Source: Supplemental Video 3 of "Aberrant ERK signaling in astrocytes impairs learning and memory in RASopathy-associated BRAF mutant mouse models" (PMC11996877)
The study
The authors use mice and human cortical spheroids carrying BRAF K499E (KE), a RASopathy-associated mutation in the RAS/ERK pathway, and test what it does in brain cells and to learning and memory.

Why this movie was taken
It compares spontaneous calcium activity in slices of the hippocampal CA1 region from adult C57BL/6 mice. All mice received viruses driving astrocyte-selective expression of the calcium sensor GCaMP6f (shown in grey, brighter when calcium rises). They also received virus for normal BRAF (WT) or BRAF KE in astrocytes, plus either tdTomato (control) or hPMCA2w/b, a plasma membrane pump that exports cytosolic calcium. Four labelled panels: WT+Tomato (top left), KE+Tomato (top right), WT+hPMCA2w/b (bottom left), KE+hPMCA2w/b (bottom right). The tdTomato signal is not shown as a separate colour. The legend gives 3 min of activity; no clock or scale bar is visible. Two-photon imaging is stated for a sister experiment and is probably used here too.

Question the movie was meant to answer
How does spontaneous calcium activity in astrocytes compare among the four conditions, in how often, where and how strongly the signal changes?

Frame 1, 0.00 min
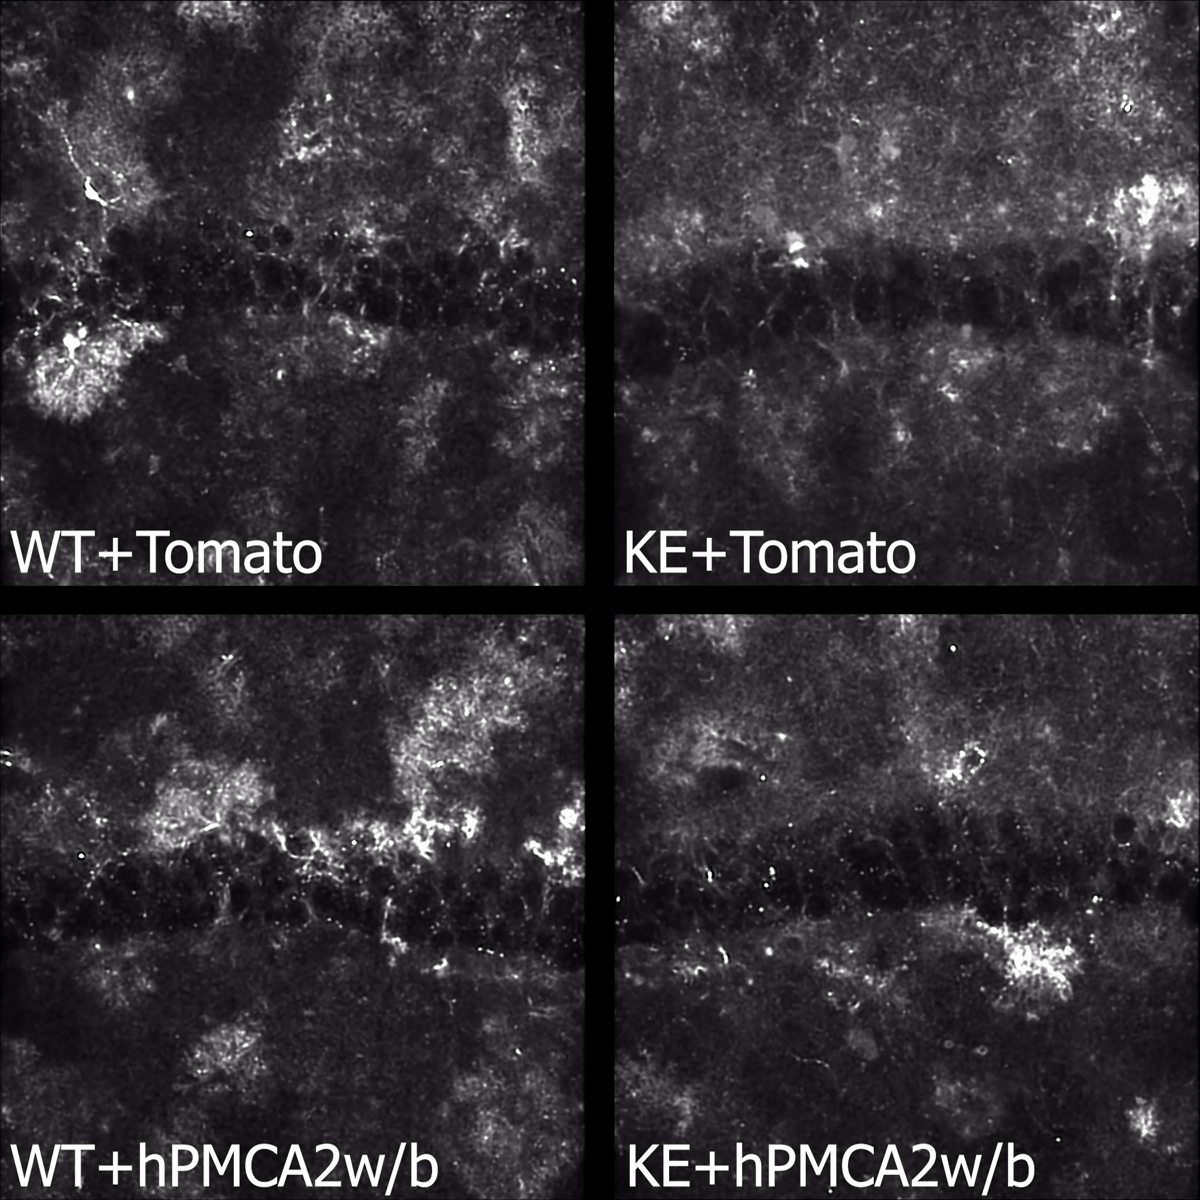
Astrocytes in adult CA1 tile the tissue in bushy territories, wrapping synapses, neuronal cell bodies and vessels. The unlabelled pyramidal neurons form the dark band of round cell-body shadows crossing each panel, and thin GCaMP6f-filled astrocyte processes thread between them. Stratum oriens and stratum radiatum flank the band, though this frame does not establish which side is which.

In other work, astrocyte calcium rises through IP3-receptor release from the endoplasmic reticulum and influx across the membrane. These rises often stay local in fine processes and sometimes fill the cell; pumps then restore the low resting level. The experiment asks whether BRAF KE, through RAS/ERK signalling, alters these events, and whether added hPMCA2w/b, by exporting calcium, damps them.

At this moment a few territories stand out in every condition: a compact bushy cell beside the cell layer in WT+Tomato, a cluster at the layer's edge in KE+Tomato, several broad domains in WT+hPMCA2w/b, and one cell plus a small ring, possibly an endfoot around a capillary, in KE+hPMCA2w/b. KE+Tomato otherwise has a rather even, diffuse signal. One frame cannot separate high calcium from strong sensor expression, so bright cells in the pump panels do not argue against extrusion; only changes over time will report activity.

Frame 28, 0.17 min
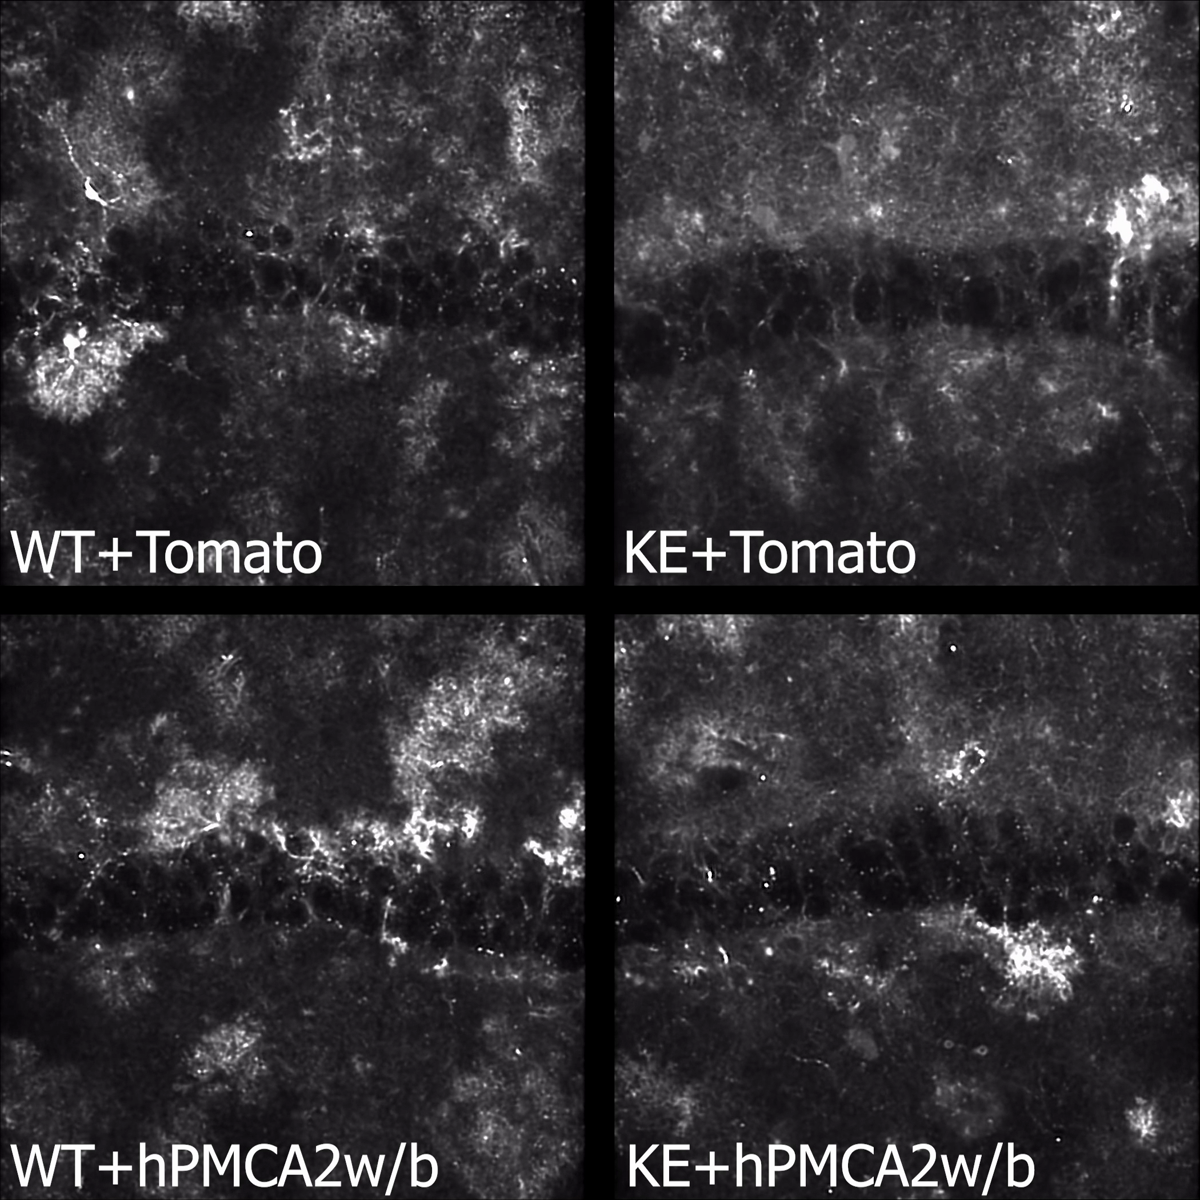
An astrocyte in KE+Tomato is running a calcium event that moves through its compartments over about ten seconds. In the cluster at the layer's edge, a process running between the pyramidal cell bodies brightens first, within a few seconds. It stays bright while a compact part at its base, perhaps the soma or a thick branch, reaches half its rise about six seconds later. In CA1 of behaving mice, calcium also tends to travel from distal processes to the soma over several seconds [PMC11089000]. Here, separate release sites or spread from outside the focal plane could look the same.

Farther along the same edge, a small site that is already bright at the start fades almost completely over about nine seconds, as clearance returns calcium toward rest. These opposite changes show local control rather than a tissue-wide rise.

In WT+Tomato, one small patch of processes, already active, brightens a little more away from the cell layer. Both pump panels hold nearly steady, so their bright territories probably reflect sensor level or sustained calcium. Ten seconds is too short to compare event rates.

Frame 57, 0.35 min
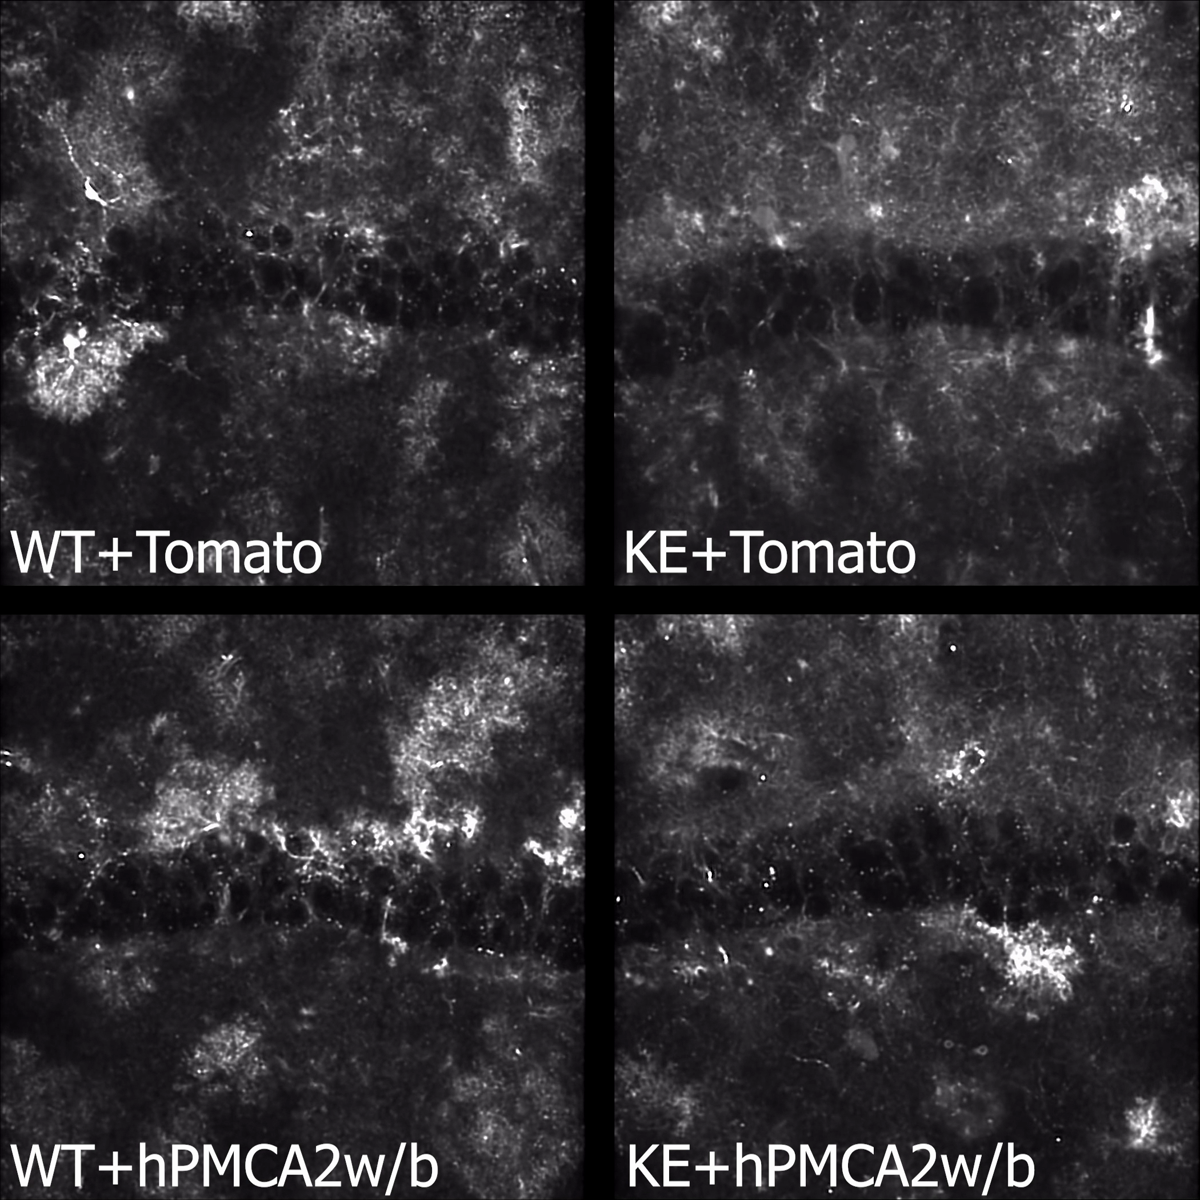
The KE+Tomato astrocyte is clearing its first calcium event while a second begins in a separate process nearby. The process between the pyramidal cell bodies dims first, over about five seconds, whereas the compact part at its base stays bright for most of the interval and weakens clearly only at the end. The thin process probably clears sooner because it has more membrane, and so more pumps, per volume, although longer release at the base would look the same.

The second event starts at the opposite border of the cell layer and extends into the layer over about four seconds, lighting a neighbouring process. It could belong to another astrocyte or to an out-of-plane branch of the first. A small site farther along the original edge also brightens at the end, so KE+Tomato activity is recurring at scattered sites.

In WT+Tomato, the active patch weakens only slightly, so its local event outlasts the interval, while a compact site at the layer's edge lights up in the last few seconds. In KE+hPMCA2w/b, the small bushy territory far from the cell layer also brightens at the end, so the pump panel is not silent. WT+hPMCA2w/b remains almost steady.

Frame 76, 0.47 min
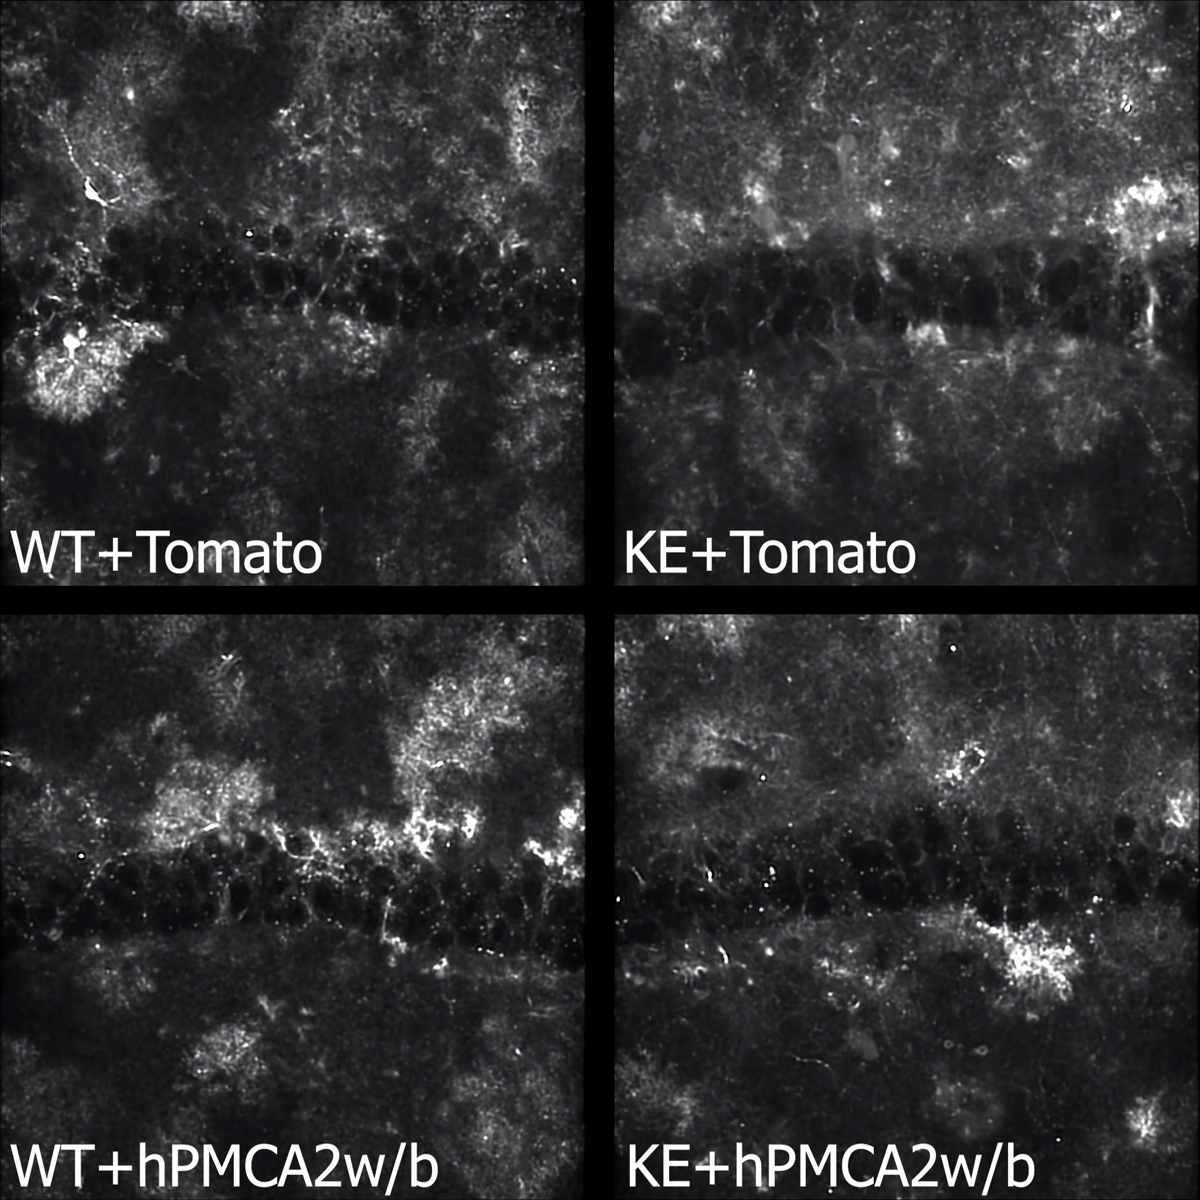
Calcium activity in the KE+Tomato astrocytes keeps shifting to new sites as earlier ones clear. The process that lit at the far border of the cell layer stays bright for a few seconds and then dims, while a compact site farther along that border switches on over about four seconds and holds. A process between the pyramidal cell bodies, nearer the opposite edge, follows about two seconds later. No continuous front links the two, so they are probably independent microdomain events, though a wave passing out of focus could join them.

At that opposite edge, the small site that had just brightened fades while a neighbouring patch deeper in the neuropil rises. Calcium may be spreading from the edge into finer branches, or a second release site may be firing as the first clears.

The other conditions show smaller, local events. In WT+Tomato, the compact site at the layer's edge fades and the neuropil patch keeps declining. In WT+hPMCA2w/b, a short process beside a bushy territory far from the cell layer brightens clearly over several seconds, so an astrocyte carrying the pump can still raise calcium locally, if this cell expresses it. KE+hPMCA2w/b shows no clear new event.

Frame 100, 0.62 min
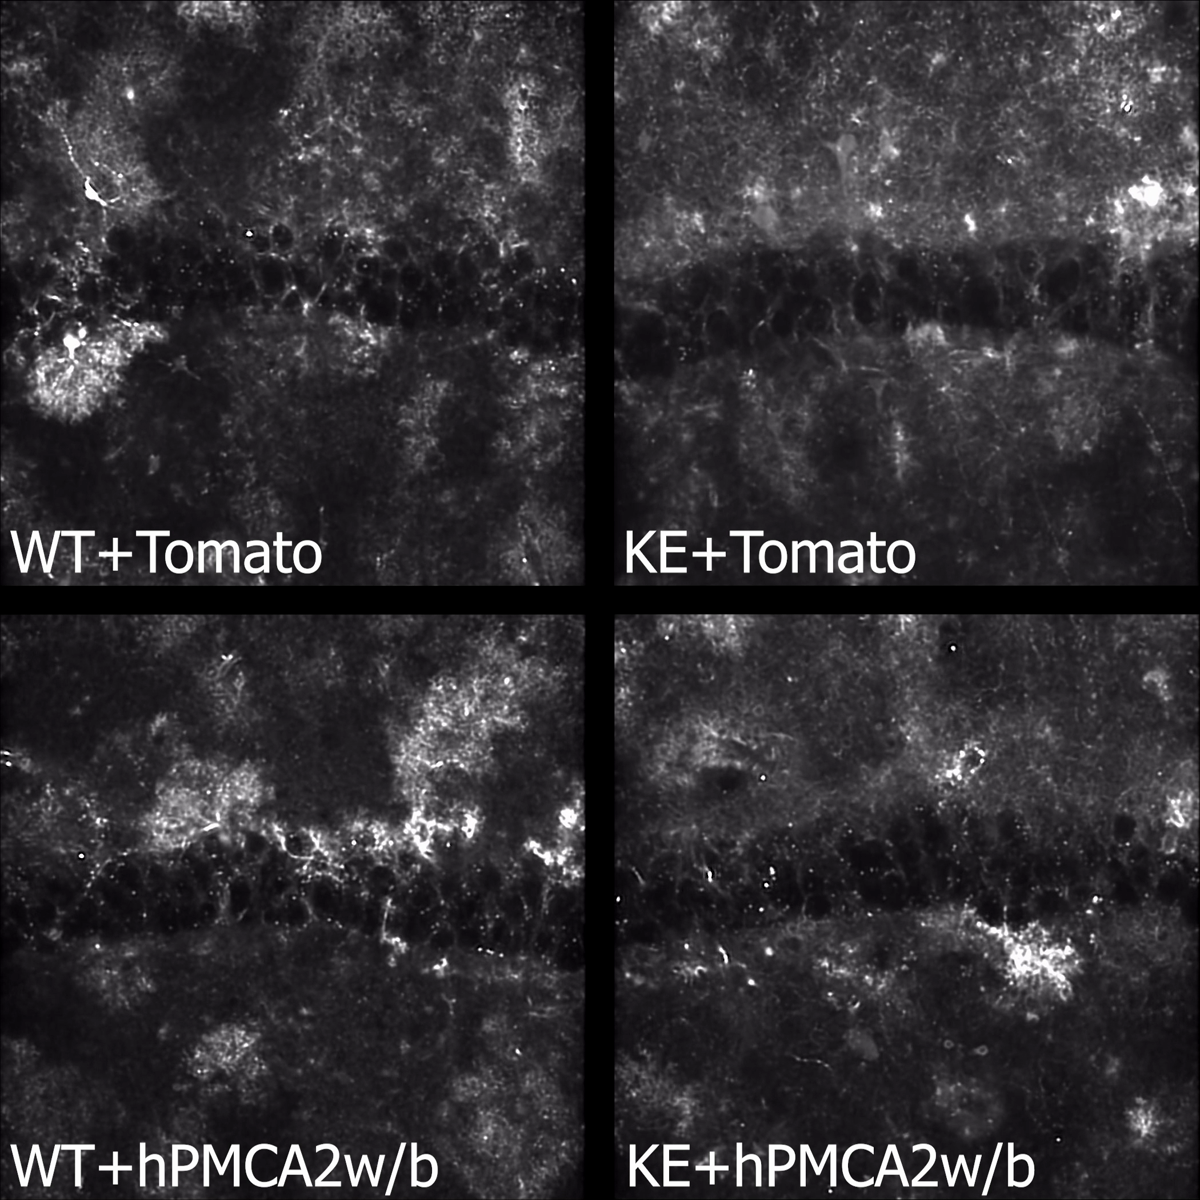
The KE+Tomato cluster stays active at its core while the process that lit from the far border empties. That process loses most of its remaining signal over about three seconds. At the cluster, a compact part on the neuropil side grows slowly brighter, a climb that began before the process cleared, as the part nearer the process of the first event fades. Release and clearance are therefore divided within the cluster too. The core's rise need not come from the far-border process, since a separate sustained release site would look the same.

Elsewhere in KE+Tomato, the compact site on the far border declines slowly over most of the interval, and the process between the pyramidal cell bodies clears over about eight seconds. A tiny new site near the first border switches on within a few seconds and persists, so brief and prolonged microdomains coexist. A larger patch beside the cluster, deeper in the neuropil, begins to brighten at the end.

In WT+Tomato, another neuropil patch starts to rise as the first one finishes clearing. In WT+hPMCA2w/b, the short process clears. In KE+hPMCA2w/b, a neuropil patch nearly doubles in brightness within about four seconds, so the pump, if working there, does not abolish every event.

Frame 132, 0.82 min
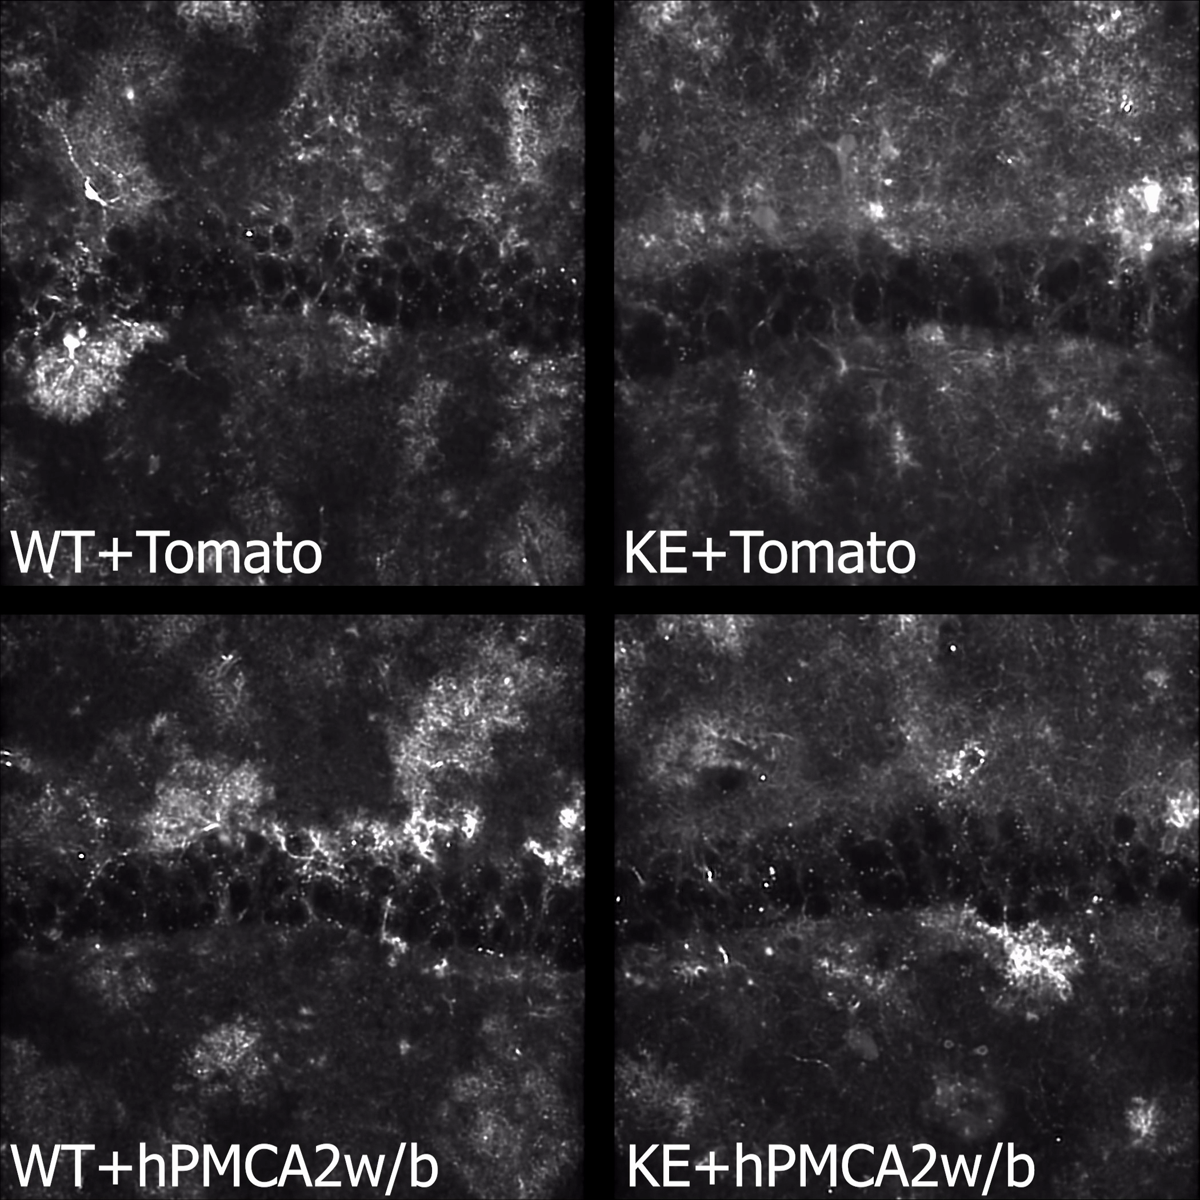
The KE+Tomato astrocytes keep firing at new sites as older ones clear, and the cluster's surroundings join in. The patch beside the cluster, deeper in the neuropil, peaks first, and a branch on the cluster's edge follows about three seconds later; both then fade within several seconds. Calcium or IP3 may have passed from one to the other, although no front joins them. The cluster's compact part stays high throughout.

Along the first border, the tiny site that had just switched on clears within about five seconds, while another spot farther along, away from the cluster, brightens and holds. Such a short, focal rise suggests brief release or influx within one microdomain, with pumps and buffering ending it. Beyond the far border, the compact site keeps declining slowly. A branching structure, perhaps an astrocyte's main processes, begins to brighten, and a small neuropil site switches on and persists. They lie far apart with no visible front between them, so they are probably independent.

WT+Tomato has its own event: the neuropil patch that had begun to rise peaks and stays bright. In KE+hPMCA2w/b, the active patch partly clears and then fires again, and WT+hPMCA2w/b gains one small flickering spot. KE+Tomato still has far more active sites, though only one field represents each condition.

